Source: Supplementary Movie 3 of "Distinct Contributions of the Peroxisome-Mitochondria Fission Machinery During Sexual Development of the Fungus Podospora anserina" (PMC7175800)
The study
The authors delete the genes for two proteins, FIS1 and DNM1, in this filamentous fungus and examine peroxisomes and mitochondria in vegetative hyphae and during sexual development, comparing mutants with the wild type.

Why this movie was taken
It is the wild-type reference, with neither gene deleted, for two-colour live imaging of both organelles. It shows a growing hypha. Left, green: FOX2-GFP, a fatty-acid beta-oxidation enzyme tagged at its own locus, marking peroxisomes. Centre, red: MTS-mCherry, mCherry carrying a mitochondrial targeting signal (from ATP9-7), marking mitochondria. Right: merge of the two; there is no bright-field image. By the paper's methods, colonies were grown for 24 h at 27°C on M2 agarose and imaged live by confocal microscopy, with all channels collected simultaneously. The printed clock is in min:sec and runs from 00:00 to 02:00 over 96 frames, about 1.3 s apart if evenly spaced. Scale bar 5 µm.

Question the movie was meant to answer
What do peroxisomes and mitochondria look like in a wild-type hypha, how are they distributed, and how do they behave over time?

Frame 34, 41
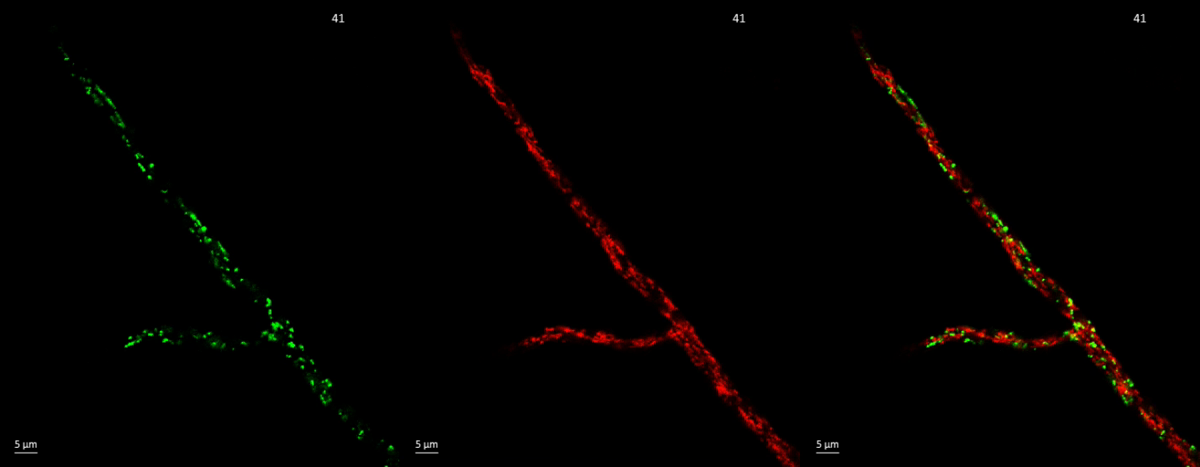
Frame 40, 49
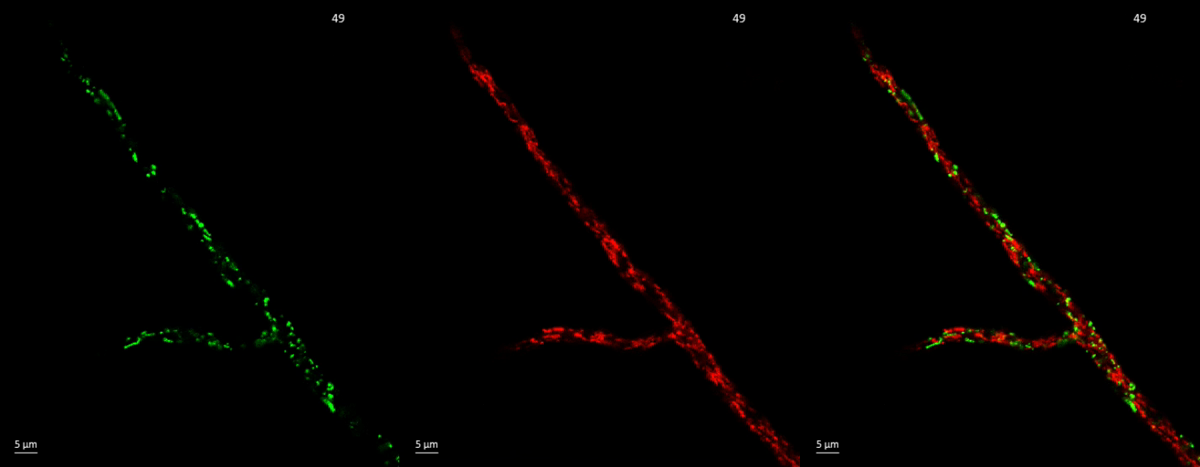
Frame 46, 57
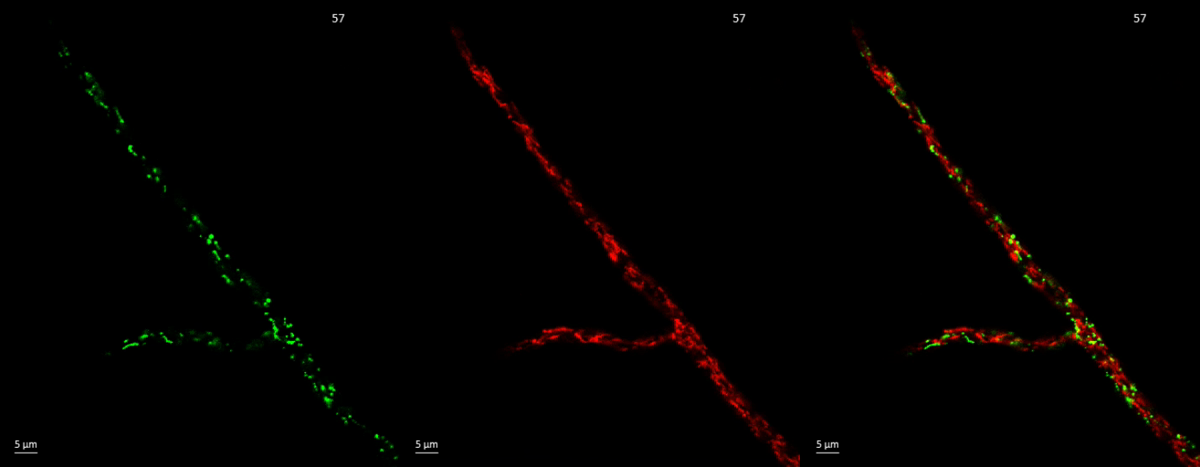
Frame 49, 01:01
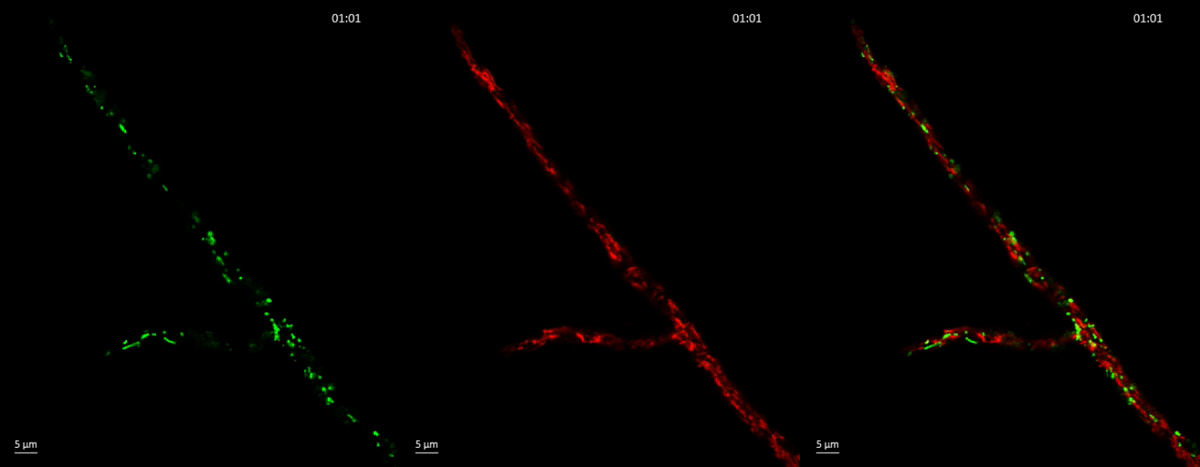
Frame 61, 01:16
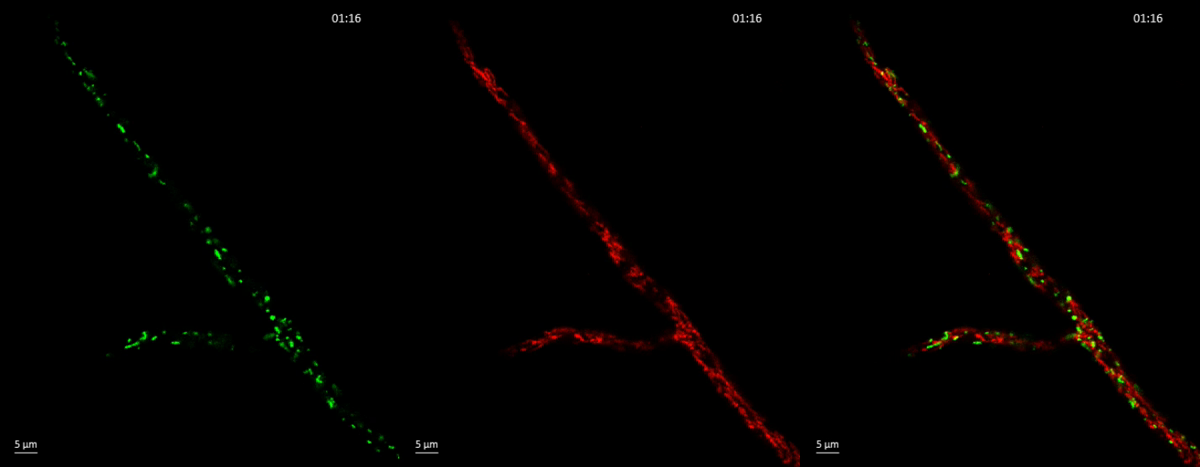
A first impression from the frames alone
One unusually bright, round peroxisome signal stays parked for over a minute and shifts only in small steps, both away from the junction. In the frames this dot looks larger and rounder than most neighbours. It can be followed from about 40 s to 02:00 while nearby peroxisomes regroup. It moves only near 01:21 and 01:30, by about 1 µm each time and both times away from the branch point, then holds for the last 30 s. Local mitochondria do not make these steps. Long rests, step-like moves in one direction and large size suggest a specialised or tethered peroxisome. In related filamentous ascomycetes, Woronin bodies form from large peroxisomes that become anchored at the cell cortex, often near septa; a Woronin-body-bearing peroxisome here is a guess. A cluster of touching peroxisomes or a mitochondrial tether is also possible.

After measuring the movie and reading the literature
A large peroxisome parks, hops twice, parks again
In one living fungal filament, one large, bright peroxisome rests for tens of seconds, makes two jumps of about one micrometre in the same direction while the mitochondria stay put, and rests again; other peroxisomes in the same filament also park and hop, so it need not be a special kind.

No test of a tether or Woronin body can be run on this movie: it has no HEX1 label, septum marker or bright-field. What follows concerns motion, from one spot in one hypha.

Peroxisomes in fungal hyphae mostly jitter locally and occasionally run. The first reader noticed a bright round FOX2-GFP spot above a branch, apparently parked for over a minute and moving only in two small steps away from the junction.

The behaviour is real. Tracked in every frame, the spot holds one site through frames 47-64, a second through 65-71 and a third through 72-96. The moves are single-frame hops of 0.9 and 1.3 µm at about 01:20 and 01:29; the next largest step is about 0.3 µm. Old and new sites switch together, which fits one object. Neither mitochondria nor the other local peroxisomes shift in bulk, by a test that recovers a known shift.

Two qualifications. Before frame 47 the object is a lobed column, and it rounds up while the field dims and partly blurs, so focus may contribute. It also blurs alone at frame 84, so it moves in depth.

Is it special? Intensity is near the 91st percentile, but several round spots per frame are as wide. Of 439 resting plateaus, 40 last about 25 s or longer, 5 of them bright, and 19 of 21 clean hops occur elsewhere. Depending on settings, 1-4 other spots also make two successive hops, mostly keeping direction. They are dimmer with shorter stays, so the dot remains the most striking case. A crude Poisson estimate gives 2-7% for a given spot, without correction for choosing among about 100.

The simplest reading is an ordinary large peroxisome or tight clump with rest-and-hop motion. Transport by microtubules and endosomes is known in other fungi, but nothing here shows the motor. A Woronin-body-bearing peroxisome cannot be excluded: relatives tether such bodies at the cortex, and in Aspergillus many peroxisomes carry Woronin-body signal. Against it, the spot's centre lies over 1 µm inside the measured outline.

The source paper uses this movie only as a reference; I found no description or plot of single-peroxisome motion, and its wild-type stills show mixed-size puncta. Supplementary Figure 5 shows no wild-type peroxisomes. No second wild-type peroxisome movie exists; mutant peroxisomes are largely tubular or clustered. Labelled HEX1 and a wall dye in wild-type hyphae would settle it.

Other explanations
1. Nascent Woronin body, or peroxisome carrying one, held at the cortex: about 10-15%. Tests needed (HEX1/WSC label, wall or septum dye) cannot be run here. For: large, round, long rests; Neurospora and Sordaria form Woronin bodies from peroxisomes and tether them at the cortex. Against: dot centre is 5-6.3 px (1.2-1.5 µm) inside a generous hypha mask of half-width up to about 10.6 px, so wall contact is not shown; it hops and moves in depth. In A. nidulans peroxisomes with Woronin-body signal move too, so mobility does not exclude it.
2. Cluster of touching peroxisomes: about 30%, overlapping the best explanation. For: lobed origin in frames 33-46, neighbours touching in 64-72. Against: round and moving as a unit for about 50 frames. Not resolvable here.
3. Tether to a mitochondrion: about 10%. Against: red does not move at the hops; no constant partner in merge crops (by eye).
4. Stage or hyphal drift: under 2%; zero red shift.
5. Identity swap: under 5%; sites switch together. C is dimmer and broader at first, so a swap through depth at hop 2 is not fully excluded.
6. Cytoplasmic flow: about 10%; one peroxisome at (287,318) hops the same way on frame 71→72, but bulk signal does not shift.
Rivals overlap and do not sum to 100%.

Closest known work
Nearest: PMC9882315 (passages read): in Aspergillus nidulans only a small population of peroxisomes move far at a time; about 10% of movements exceed 3 µm; about two thirds of cytoplasmic peroxisomes carry Woronin-body signal. Same: resting and moving peroxisomes. Differs: species; 1-µm hops not scored.
PMC2690989 (passages read): Woronin bodies form from peroxisomes and are immobilised at the cortex through Leashin; dispersed cortical pattern in Neurospora and Sordaria. Differs: identified by HEX/WSC markers.
PMC4895713 (passages read): in Ustilago maydis about 95% of peroxisomes show diffusion-like motion, about 5% directed runs. Differs: basidiomycete, population statistics.
PMC10782954 (passages read): P. anserina, same laboratory; large 'swollen' peroxisomes in Δpex7 and Δpex20, not seen in wild type in that assay. Differs: stills, mutants.
PMC5176036 (search result only): review of endosome-driven peroxisome motility.
Left as new: one example of long rests separated by two same-direction hops in wild-type P. anserina; no hit in six searches described it.

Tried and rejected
Drift, mitochondrial co-movement, bulk shift of peroxisomes, identity swap, spliced or duplicate frames. Exceptional size or lifetime: not upheld. Exceptional two-hop behaviour: not upheld as unique, 1-4 other spots do it. Linked tracks mix neighbours, so fixed-site residence was used. First population width fit failed at the image border, redone. Septum sought: no bright-field, and mitochondria-poor gaps change position, so none can be placed.

